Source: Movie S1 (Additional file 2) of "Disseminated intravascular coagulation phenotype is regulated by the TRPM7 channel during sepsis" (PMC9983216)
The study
The authors use endotoxin (LPS) to mimic sepsis in cultured endothelial cells, mice, zebrafish and rats, and test what the channel TRPM7 does in cell adhesion to vessel walls and in clotting.

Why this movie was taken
It is one time point (3 h after LPS, 3 mg/kg i.p.) in a series imaging the retina of live, anaesthetised female C57BL/6 mice, with or without the TRPM7 inhibitor carvacrol. This mouse received LPS without carvacrol. Confocal scanning laser ophthalmoscope, single view close to the optic nerve head. Grey: reflected 638 nm light, showing retinal anatomy. Red: injected anti-Ly6G antibody (Alexa Fluor 647), labelling neutrophils. The paper says views include arterioles and venules, but none are labelled in these frames. Methods: 30 frames per second, 30 s videos, field 425 to 575 µm, noise removed with a 3D median filter. No clock or scale bar in the frames; about half the frames are distinct.

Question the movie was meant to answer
Do labelled neutrophils interact with the retinal vessel walls (contacts over 1 s) at this time, and how often?

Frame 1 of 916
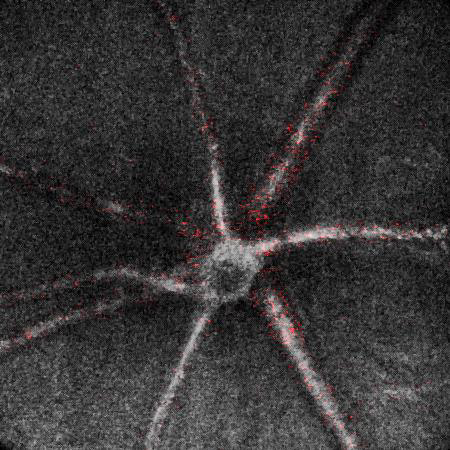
The retinal circulation enters and leaves the eye at the optic nerve head, the reflective disc from which the large vessels radiate across the inner retina. Arterioles bring blood in here and venules drain it; the broader vessels with wide dark flanks are probably venules, but calibre in one frame cannot settle that. Normally the endothelium lining them is quiescent and neutrophils sweep past in the flow. Endotoxin changes this: in other vascular beds, LPS sensed through TLR4 makes endothelial cells display P- and E-selectin, which catch and roll neutrophils, then ICAM-1, which neutrophil β2 integrins grip to arrest, mostly in venules. The study asks whether TRPM7, a cation channel, supports such adhesion; this mouse, 3 h into endotoxaemia, has the channel uninhibited.

Anti-Ly6G signal already follows the vessels, as fine speckle that is densest in several broad vessels near the disc and sparse in the tissue between. Much of it could be unbound antibody in plasma, or passing cells blurred by flow, plus noise. One compact, brighter cluster at the edge of a broad vessel just beyond the disc could be a neutrophil at the wall. Whether it is held there for over 1 s, or is simply passing, needs later frames.

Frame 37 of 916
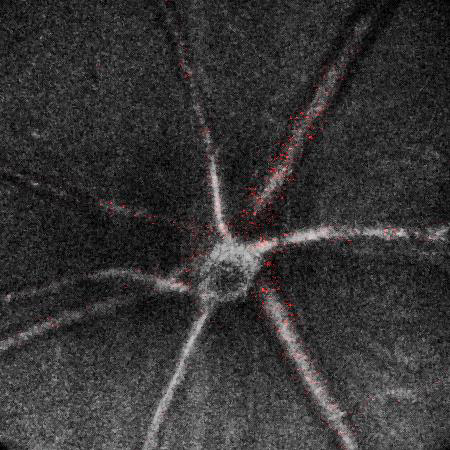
Over about 1.2 s at the stated frame rate, no neutrophil can be seen held at a vessel wall. The cluster I flagged as a possible adherent cell has dispersed within about 0.2 s and does not re-form there, so it was probably a passing cell or chance noise. The opening view carried more label over the field as a whole, probably because it was less smoothed, which makes that cluster weak evidence. Anti-Ly6G grains keep appearing in the same broad vessels near the disc, but in new positions each time. They fill the dark flanks as well as the bright central reflex, which suggests labelled contents of the lumen more than a coat of cells on the endothelium.

An arrested neutrophil should stay put as a compact spot, and a rolling one, typically moving at tens of µm/s or less in other venules, should creep along the wall. Neither pattern stands out. About 0.15 s in, the whole retina lurches by roughly 12% of the field and is nearly back within about 0.2 s, probably a breath or eye movement; label dips for that moment without neutrophils having left. The interval barely exceeds the 1 s criterion, so adhesion elsewhere or later remains possible.

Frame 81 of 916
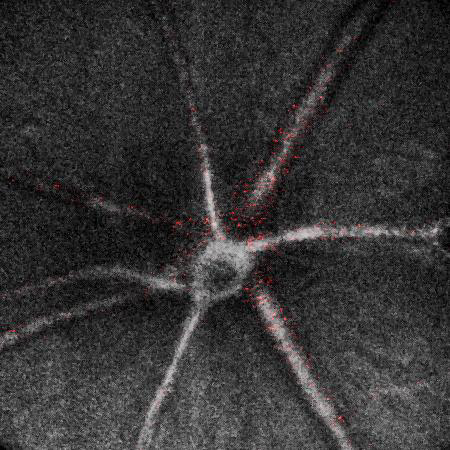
Neutrophils still show no sustained grip on the retinal endothelium: over this further 1.5 s or so, I can follow no labelled cell resting on or creeping along a vessel wall. The Ly6G grains are reshuffled each time, yet stay concentrated in the same broad vessels near the disc and remain sparse in several narrower ones. That fits labelled blood renewed by flow, with wider lumens holding more of it per unit area, though detector noise over plasma antibody would look similar. The retina and its vessels shift together, probably with breathing or eye movement, so contact must be judged relative to the vessel.

One compact grain now sits at the edge of a broad vessel, well away from the disc. It is not evident there just before, so it is only a new candidate.

Three hours may be early: in rodent endotoxin uveitis, retinal leukocyte adhesion typically builds over many hours, while lung and liver capture many neutrophils sooner.

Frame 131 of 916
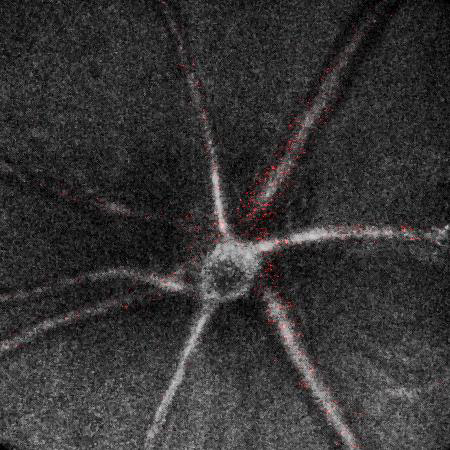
Blood carrying anti-Ly6G signal keeps moving through the retinal vessels, still with no neutrophil I can follow at the endothelium. The candidate at the edge of the broad vessel away from the disc is not recognisable about 0.3 s later and does not return as a compact spot, even allowing for the drift of the whole retina. It therefore fails the 1 s criterion and was probably a passing cell or noise.

At the roots of two broad vessels, the reshuffling grains continue toward the disc past the point where the bright vessel reflex fades. The vessels probably dip into the nerve head there and return less light, while their lumens still carry label. This favours circulating contents, though it cannot separate cells from free antibody.

After about 4.4 s, firm arrest is not evident in these large vessels. Brief tethering could escape notice, and smaller venules, a common site of capture in other tissues, are poorly resolved here.

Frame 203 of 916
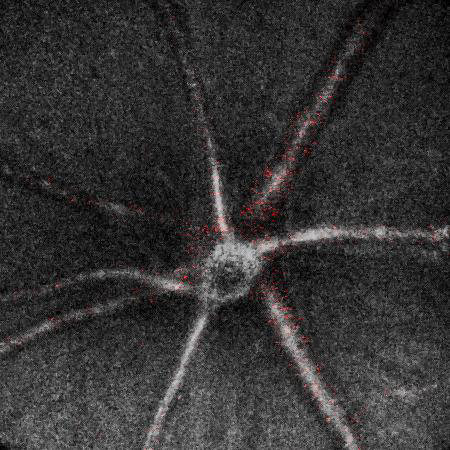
Blood keeps carrying the Ly6G label through the retina, and the endothelium still shows no neutrophil held for over 1 s. A contact that long should recur at the same place on the wall in views 0.4 s apart, but none does over this 2.4 s. One compact grain appears at the edge of a broad vessel just beyond the disc, yet is absent 0.4 s before and after. It was probably a passing cell, a very brief tether or noise. Another now sits where a vessel joins the disc on the opposite side, and is only a candidate.

About 0.7 s in, the whole retina lurches by roughly 15% of the field and is nearly back within about 0.2 s, some 2.5 s after the previous shift. A breath or a jerk of the eye under anaesthesia is the likely cause, and the brief loss of label then is not a loss of neutrophils.

The pattern among vessels is steadier than the grains: broad vessels and their roots stay labelled, while some narrow ones stay nearly bare. Label is not visibly building up at any wall, which fits steady throughflow. The uneven pattern alone does not show neutrophil enrichment in venules, because a deeper lumen or different focus could also give more signal.

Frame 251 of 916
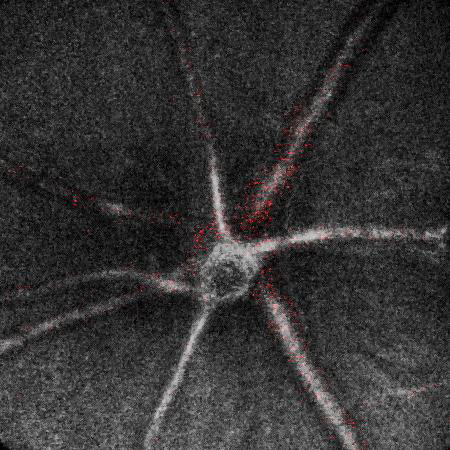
Neutrophils still are not visibly holding on to the retinal endothelium over this 1.6 s, while labelled blood remains in the vessels. The candidate where a vessel joins the disc is gone within about 0.3 s, so it fails the 1 s criterion.

Midway, the whole retina lurches again by roughly an eighth of the field, about 2.5 s after the last time, and is nearly back about 0.3 s later, probably with a breath or gasp under anaesthesia. The Ly6G speckle at the root of the broad vessel moves with that vessel, which ties the signal to the vessel and argues against a fixed optical background, though it still cannot separate cells from plasma antibody. The lurch also brings into view a fork in a narrower, strongly reflective vessel, with no compact labelled cell evident at it, though motion could hide one.

Small grain clusters now lie on a faint vessel away from the disc, beside the disc, and along a fine vessel in the periphery. They are new candidates, as such grains have so far been transient.

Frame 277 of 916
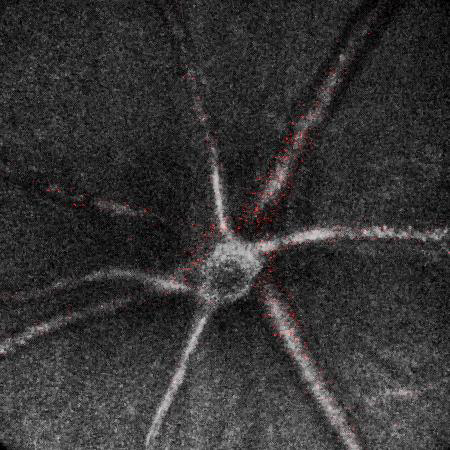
Neutrophils still make no contact with the retinal endothelium that I can follow, and blood carrying the Ly6G label keeps passing through the same broad vessels. Two of the last candidates, beside the disc and on the fine peripheral vessel, disperse within about 0.15 s, so they were probably passing cells, brief touches or noise. The faint vessel away from the disc again carries a small grain cluster near the earlier site, but I cannot follow it continuously in between. Repeated passage of label through that vessel explains this as well as one held cell would, and 0.9 s is too short to meet the criterion, so this site alone stays open.

Label at the root of the broad vessel thickens and thins from moment to moment without a lasting gain. Neutrophils accumulating on the wall should leave spots that persist, so fluctuating lumen contents or detector noise fits better.

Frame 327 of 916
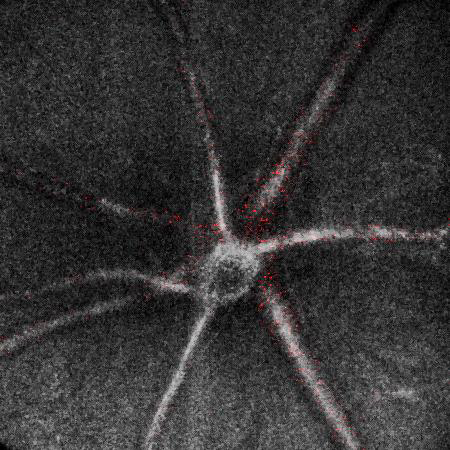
Neutrophils still show no hold on the endothelium lasting over 1 s, while labelled blood remains in the same broad vessels for this further 1.7 s. The site left open on the faint vessel now fails: its grains thin out within about 0.6 s, and later grains lie at other points along the vessel. A held cell would have returned to one place, so intermittent passage of label or noise fits better. Grains also crowd briefly along one broad vessel near its root, then spread out within about 0.3 s without leaving a lasting spot. This could be a passing cell or fluctuation in the signal.

The retina lurches again, in the same direction and roughly 2.5 s after the last time, and is back within about 0.3 s. This repetition strengthens the case for a gasping breath under anaesthesia. The disc rim dims and its central pit blurs as the focus probably shifts too, so weaker label at that moment does not mean neutrophils left.

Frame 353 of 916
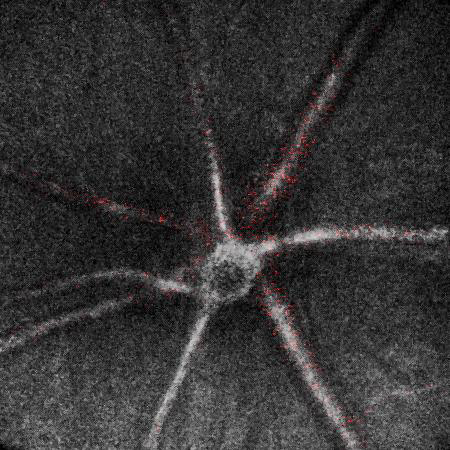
Neutrophils still do not visibly hold on to the endothelium, and blood in the same broad vessels stays labelled over this 0.9 s. The Ly6G grains near the vessel roots change position every 0.15 s or so without building up at a wall. One tight clump appears beside the disc, where the faint vessel joins it, but is absent 0.15 s before and after, so a passing cell, brief touch or noise explains it better than adhesion.

That faint vessel ends the interval with label scattered along more of its length, including grains near its reflective stretch. They are not at quite the same place along the vessel as those seen at the start, and are sparse in between, which favours intermittent passage or noise over a held cell. The interval is itself shorter than the 1 s criterion, so these new grains are only candidates. Its repeated labelling shows that a vessel can return little reflected light yet still carry label, so reflectivity is a poor guide to which vessels are perfused.

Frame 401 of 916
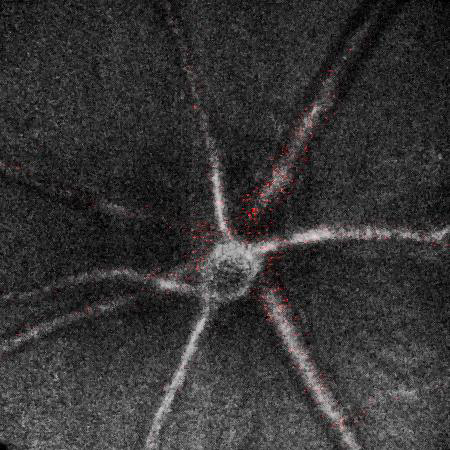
Neutrophils again form no contact with the endothelium that I can follow. This 1.6 s is long enough to test the grains left open on the faint vessel, and they fail: the patches near its reflective stretch thin within about 0.3 s, and that stretch ends nearly bare. Label also gathers where this vessel meets the disc, but as grains that shift every 0.3 s or so, ending as a diffuse patch. Noise over steadily labelled blood explains that better than a held cell.

A compact cluster now lies at the root of the broad vessel beyond the disc. Label was already dense there, but looser, over the preceding half second, so this could be a cell, a chance crowding of grains or fluctuating lumen signal; it is a new candidate only.

About 0.6 s in, the retina lurches by roughly 13% of the field, in the same direction as before and 2.3 s after the last time, and is nearly back within about 0.2 s. The event is brief, but it keeps the regular rhythm I attribute to breathing, although respiration itself is not recorded.

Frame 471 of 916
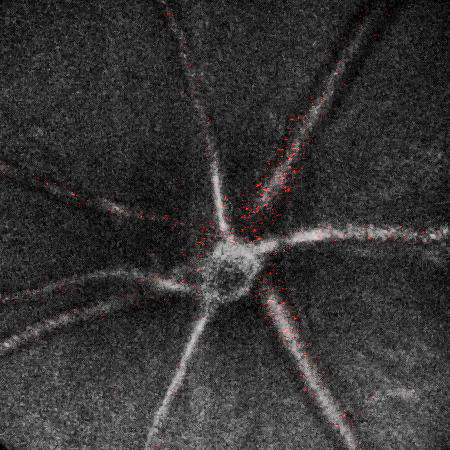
Blood keeps carrying Ly6G label through the same broad vessels, and no neutrophil visibly stays on the endothelium through this 2.3 s. The compact cluster at the broad vessel's root loosens into scattered grains within about 0.4 s and does not re-form as one spot, so it fails the 1 s criterion. A passing cell, a brief touch or a chance crowding of grains fits better than arrest.

Label thins across the vessels about 1.5 s into the interval, then recovers within about 0.4 s. The whole retina lurches by roughly 15% of the field at the same moment, so motion explains the dip, and it need not mean fewer cells in the blood. The lurch is as large as the earlier ones and comes 2.5 s after the last, so the rhythm holds and slow breathing remains its likeliest cause.

Grains now lie along the broad vessel's flank and on the faint vessel, but neither vessel shows a lasting gain. They are unproven candidates.

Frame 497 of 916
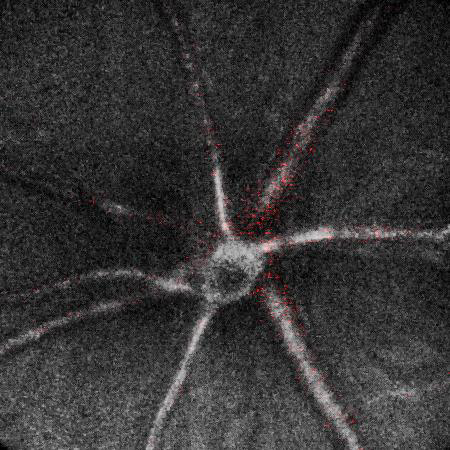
Neutrophils again show no lasting hold on the endothelium over this 0.9 s, while blood keeps carrying Ly6G label through the same broad vessels. The grains left open on the faint vessel thin within about 0.15 s. Label is back near that site about 0.3 s later, but ends farther along toward the disc, with no continuous track between, so noise over labelled blood fits better than one held or rolling cell. On the broad vessel's flank, the grains also reshuffle without leaving a fixed spot.

Label gathers briefly on a reflective vessel beside the disc, then is gone about 0.15 s later, too short-lived to count as adhesion. Grains now overlie the root of another reflective vessel and are only a candidate.

Label is densest in the dim roots of the broad vessels, but it does not simply avoid reflective ones. Of two strongly reflective vessels with similar reflectance, one carries several times more label than the other, and both exceed the nearly unlabelled tissue. Leaked reflected light cannot explain that, so the signal more likely comes from labelled cells or antibody in the lumen, though noise contributes.

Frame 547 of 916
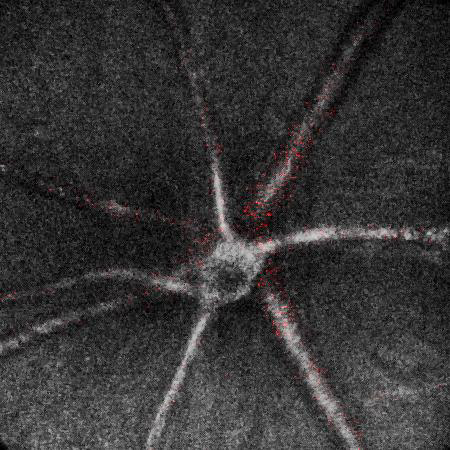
Neutrophils still form no lasting contact with the endothelium over this 1.7 s, while blood keeps carrying Ly6G label through the broad vessels. The grains at the root of the reflective vessel come and go without keeping one position, and that root is nearly bare by the end, so that candidate fails. About 0.3 s in, a bright compact spot appears at the root of one broad vessel, and about 0.2 s later another at the disc margin by the root of the other. Each lasts little more than 0.1 s. They are the best candidates so far for single passing neutrophils, or very brief tethers, but fall far short of 1 s, and noise could still make them. The faint vessel ends with label spread along its length, again without one fixed site. Grains now crowd over the reflex of a broad vessel, a new candidate only.

About 0.7 s in, the retina lurches by roughly 14% of the field and is mostly back within about 0.2 s, 2.4 s after the last lurch. Similar spacing and size each time strengthen the case for regular slow breathing.

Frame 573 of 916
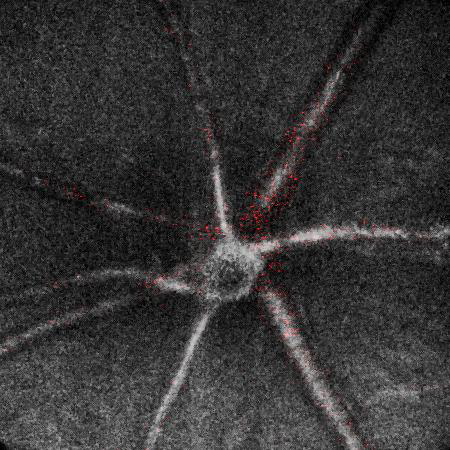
Neutrophils still show no lasting hold on the endothelium, and blood keeps carrying Ly6G label through the same broad vessels over this 0.9 s. The grains over the broad vessel's reflex thin within about 0.15 s. Label lies near that site again at the end, slightly displaced and without a continuous spot in between, so noise over labelled blood fits better than a held cell. A tight clump at that vessel's root appears for one view only and is gone 0.15 s later.

Grains also gather where the faint vessel meets the disc and thicken at the other broad vessel's root. Both sites have filled and thinned before, so these are only candidates.

After about 19 s, arrest is not evident in these large vessels. Their flow alone need not prevent it: in another mouse model of endotoxin inflammation, leukocytes rolled along major retinal veins, though not arteries, with several seen at 4 h and a peak at 48 h (PMC2569143). At 3 h the endothelium may simply not yet display enough adhesion molecules, whatever TRPM7 contributes, but neither shear nor adhesion molecules are measured in this movie.

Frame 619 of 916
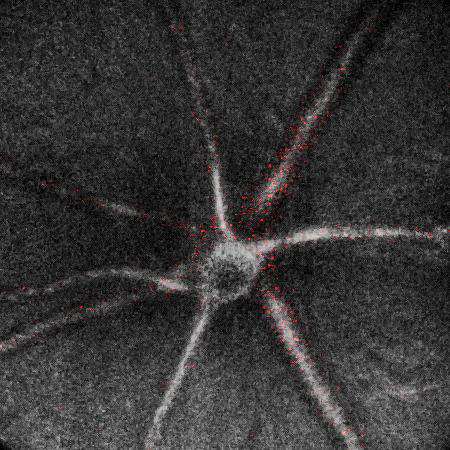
Neutrophils still keep no hold on the endothelium over this 1.5 s, and blood goes on carrying Ly6G label through the same broad vessels. Both open candidates fail. At the broad vessel's root, label thins within about 0.3 s, crowds again about 1 s later, then loosens within another 0.3 s. Where the faint vessel meets the disc, grains scatter and return in a similar way, without one spot persisting. Fluctuating lumen contents or noise explains this better than arrested cells, as it does for a brief crowding of grains on the other broad vessel.

Midway, the retina lurches by roughly a tenth of the field and the disc dims, recovering within about 0.3 s. This comes about 2.5 s after the last lurch, and no beat of the rhythm has been skipped. Slow breathing, near 24 per minute, is the likeliest cause, although rhythmic eye jerks are not excluded. That is very slow for a mouse: under ketamine and xylazine infusion, others recorded about 180 per minute (PMC8222234). Deep anaesthesia or endotoxaemia may contribute. The lurch again exposes the fork in the reflective vessel, with no compact labelled cell evident there.

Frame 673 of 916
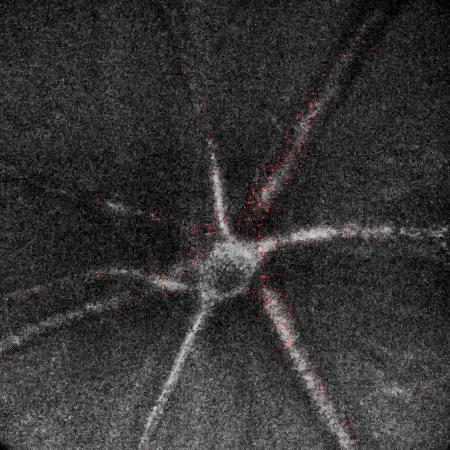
Neutrophils still form no lasting contact with the endothelium over this 1.8 s, and blood keeps carrying Ly6G label through the same broad vessels. At the root of one, label crowds and thins every 0.3 s or so without a net gain. Grains gather on a short reflective vessel beside the disc, then largely clear within about 0.3 s, too brief to count as adhesion. A compact spot ends at the disc margin by the broad vessel's root, and small clusters lie on the faint vessel. They are candidates only, as similar ones have all dispersed.

At the end, the vessels on one side of the disc shift by about 2% of the field while the disc stays nearly still, and some narrow vessels dim. Movement during the scan explains this uneven shift. It comes close to 2.5 s after the last lurch, when the next breath was due, which supports the slow breathing rhythm and means weaker label here need not mean fewer neutrophils.

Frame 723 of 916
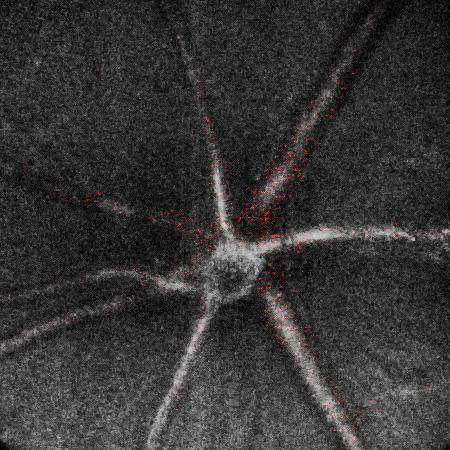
Neutrophils still keep no hold on the endothelium through this further 1.7 s, and blood keeps carrying Ly6G label through the same broad vessels. The open candidates fail. The compact spot at the disc margin is gone within about 0.3 s, and the clusters on the faint vessel thin over the same time. Grains return to that vessel about 1 s later, at shifted positions and spread along it, so noise over labelled blood fits better than held cells. A small clump at the edge of the broad vessel beyond the disc, and grains on the root of a reflective vessel, appear together midway but do not persist.

Label ends densest at the other broad vessel's root, but as shifting grains, and is a candidate only.

The uneven shift seen just before was the start of a full lurch, which peaks within the first 0.1 s here at roughly 15% of the field and is mostly over about 0.2 s later. The narrow vessels that had dimmed then regain their reflection, so motion or focus, rather than lost perfusion, probably dimmed them. No second lurch follows, as expected if breaths come about 2.5 s apart.

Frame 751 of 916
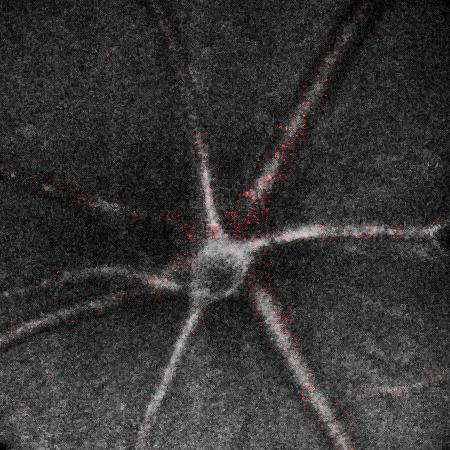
Neutrophils again show no lasting hold on the endothelium over this 0.9 s, while blood keeps carrying Ly6G label through the same broad vessels. The dense label at the broad vessel's root fails as a candidate: its brightest clump loosens within about 0.3 s, and the grains then reshuffle without settling on a wall. A small clump where the faint vessel meets the disc lasts for one view only and is gone 0.15 s later, so a passing cell, a very brief touch or noise explains it better than arrest. A compact spot now lies beside the start of the broad vessel's reflex. It was not evident 0.15 s before, so it is only a new candidate.

The disc and vessels lurch together in the last 0.15 s, by roughly 8% of the field at peak, and are still about 2% out of place at the end. This comes 2.4 s after the previous lurch. The next breath was due about now, so this supports the slow breathing rhythm, though breathing itself is not recorded.

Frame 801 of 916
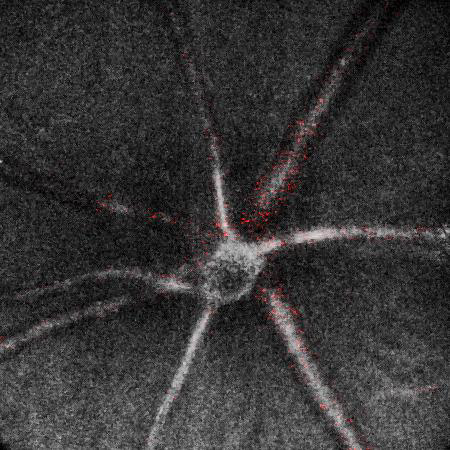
Neutrophils still make no contact lasting over 1 s that I can follow during this 1.7 s, while blood keeps carrying Ly6G label through the same broad vessels. The compact spot beside the start of the broad vessel's reflex is gone within about 0.3 s, so it fails as a candidate. Label at that root is thinner midway and dense again about 0.3 s later, without an obvious shift of the retina, so fluctuating lumen contents, noise or a small focus change could explain it. The bright grains there at the end lie closer to the disc and are unproven.

On the faint vessel, a small clump appears near the disc, fades within about 0.3 s, and is followed about 0.5 s later by grains slightly farther out. This gap favours intermittent passage or noise over a held cell.

The retina returns from its last displacement within about 0.5 s and then stays fairly steady, as expected between slow breaths.

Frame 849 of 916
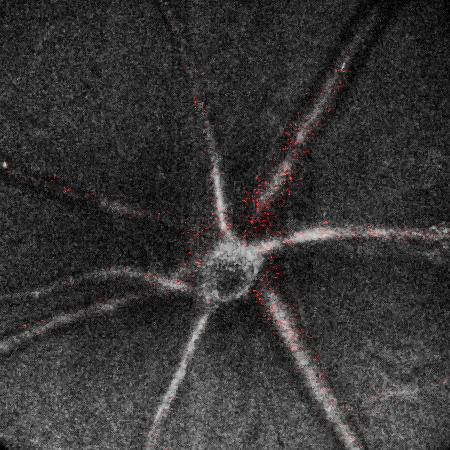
Neutrophils still show no contact with the endothelium lasting over 1 s in this 1.6 s, and blood keeps carrying Ly6G label through the same broad vessels. The bright grains at the broad vessel's root, nearest the disc, scatter within about 0.3 s. Label there is dense again from about 0.5 s onward, but its brightest grains keep changing places and never settle on one stretch of wall. Replenishment of labelled blood, or noise over it, fits this better than held cells.

A small cluster at the root of a reflective vessel brightens late and thins within about 0.3 s, too brief to count. New grains end on the broad vessel farther out, on a narrow vessel and on the faint vessel, all unproven.

The retina lurches by roughly 14% of the field about 0.9 s in and is mostly back within about 0.2 s. This comes about 2.7 s after the last lurch, close to when another slow breath was due.

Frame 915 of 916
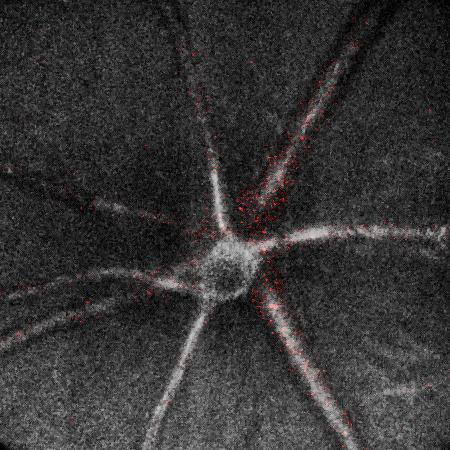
Neutrophils end the movie as they began it, with no convincing cell held on the retinal endothelium for over 1 s, while blood keeps carrying Ly6G label through the same broad vessels. In this last 2.2 s, the grains farther out on the broad vessel are gone within about 0.4 s. Those on the narrow and faint vessels come and go at shifting positions, so all three candidates fail. A crowd of grains at the root of the broad vessel beyond the disc is new at the end and cannot be tested.

One dim focus of label does keep its place, where a small tributary joins a broad vessel. It has been there throughout, at about twice the label of the lumen beside it. Two overlapping lumens explain it best, though a weakly labelled stationary cell is not excluded.

The retina lurches by roughly 14% of the field and mostly recovers within about 0.2 s, 2.5 s after the last lurch, again fitting slow breathing.

Brief contacts, small vessels and poorly labelled cells could escape notice. With TRPM7 uninhibited and no carvacrol comparison, this movie alone cannot show what the channel does.

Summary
Retinal arterioles and venules converge on the optic nerve head, and inflamed venular endothelium can capture neutrophils: selectins slow them, then ICAM-1 holds them through β2 integrins. Here, 3 h after LPS, I found no convincing capture. From 0 to 30.5 s, Ly6G label stayed in the same vessels at steady levels, densest in the broad vessels and their roots. Its grains changed position within about 0.07 s, with almost no correlation from one distinct view to the next, and label filled the lumen instead of lining the wall. Free antibody or fast-flowing cells in plasma, seen through noise, explain this best.

The retina lurched 13 times, every 2.3–2.7 s, by 8–15% of the field, mostly returning within about 0.2 s. Label dipped during each lurch. Slow breathing is the likely cause.

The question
Partly answered. I counted no convincing neutrophil contact over 1 s in about 30 s. Candidates dispersed; the clearest single spots (frames 507 and 513) lasted little more than 0.1 s. One dim focus at a tributary's junction with a broad vessel persisted throughout; overlapping lumens are likelier than a held cell, but this is unresolved. Cells as bright as those in the authors' 12 h LPS movie would have been detected: there, compact neutrophils creep for many seconds along similar large vessels. Dim cells, brief contacts and small venules could still be missed. The 3 h carvacrol movie is equally diffuse, so this pair shows no drug effect on contacts. One movie per condition cannot give a general rate or TRPM7's role.

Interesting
1. The 12 h movie shows a closely matching vessel pattern, perhaps the same eye. Its neutrophils creep toward the disc at roughly 2–20 µm/s along the two broad vessels and the faint one, which marks these as venules. The same kinds of vessel show no such cells at 3 h, so capture may begin between these times. Another endotoxin model saw several rolling leukocytes in retinal veins at 4 h and a peak at 48 h (PMC2569143). Confidence in direction is high, in eye identity moderate. Hourly imaging of one eye, with adhesion molecules stained, would test this.

2. The lurches imply breathing near 24 per minute, against about 180 in mice under ketamine and xylazine infusion elsewhere (PMC8222234). Deep anaesthesia or endotoxaemia could slow it, and resulting hypoxia could itself alter adhesion. The rhythm is certain; its cause is not, and eye jerks remain possible. Recording breathing and blood oxygen in LPS, vehicle and carvacrol mice would help.

3. Label differs several-fold between vessels of similar reflectance, so leaked reflected light is not its source. Vessel depth, calibre, focus or cell content could be. Confidence that it marks cells is low. An isotype control and transferred, separately labelled neutrophils would distinguish cells from free antibody.

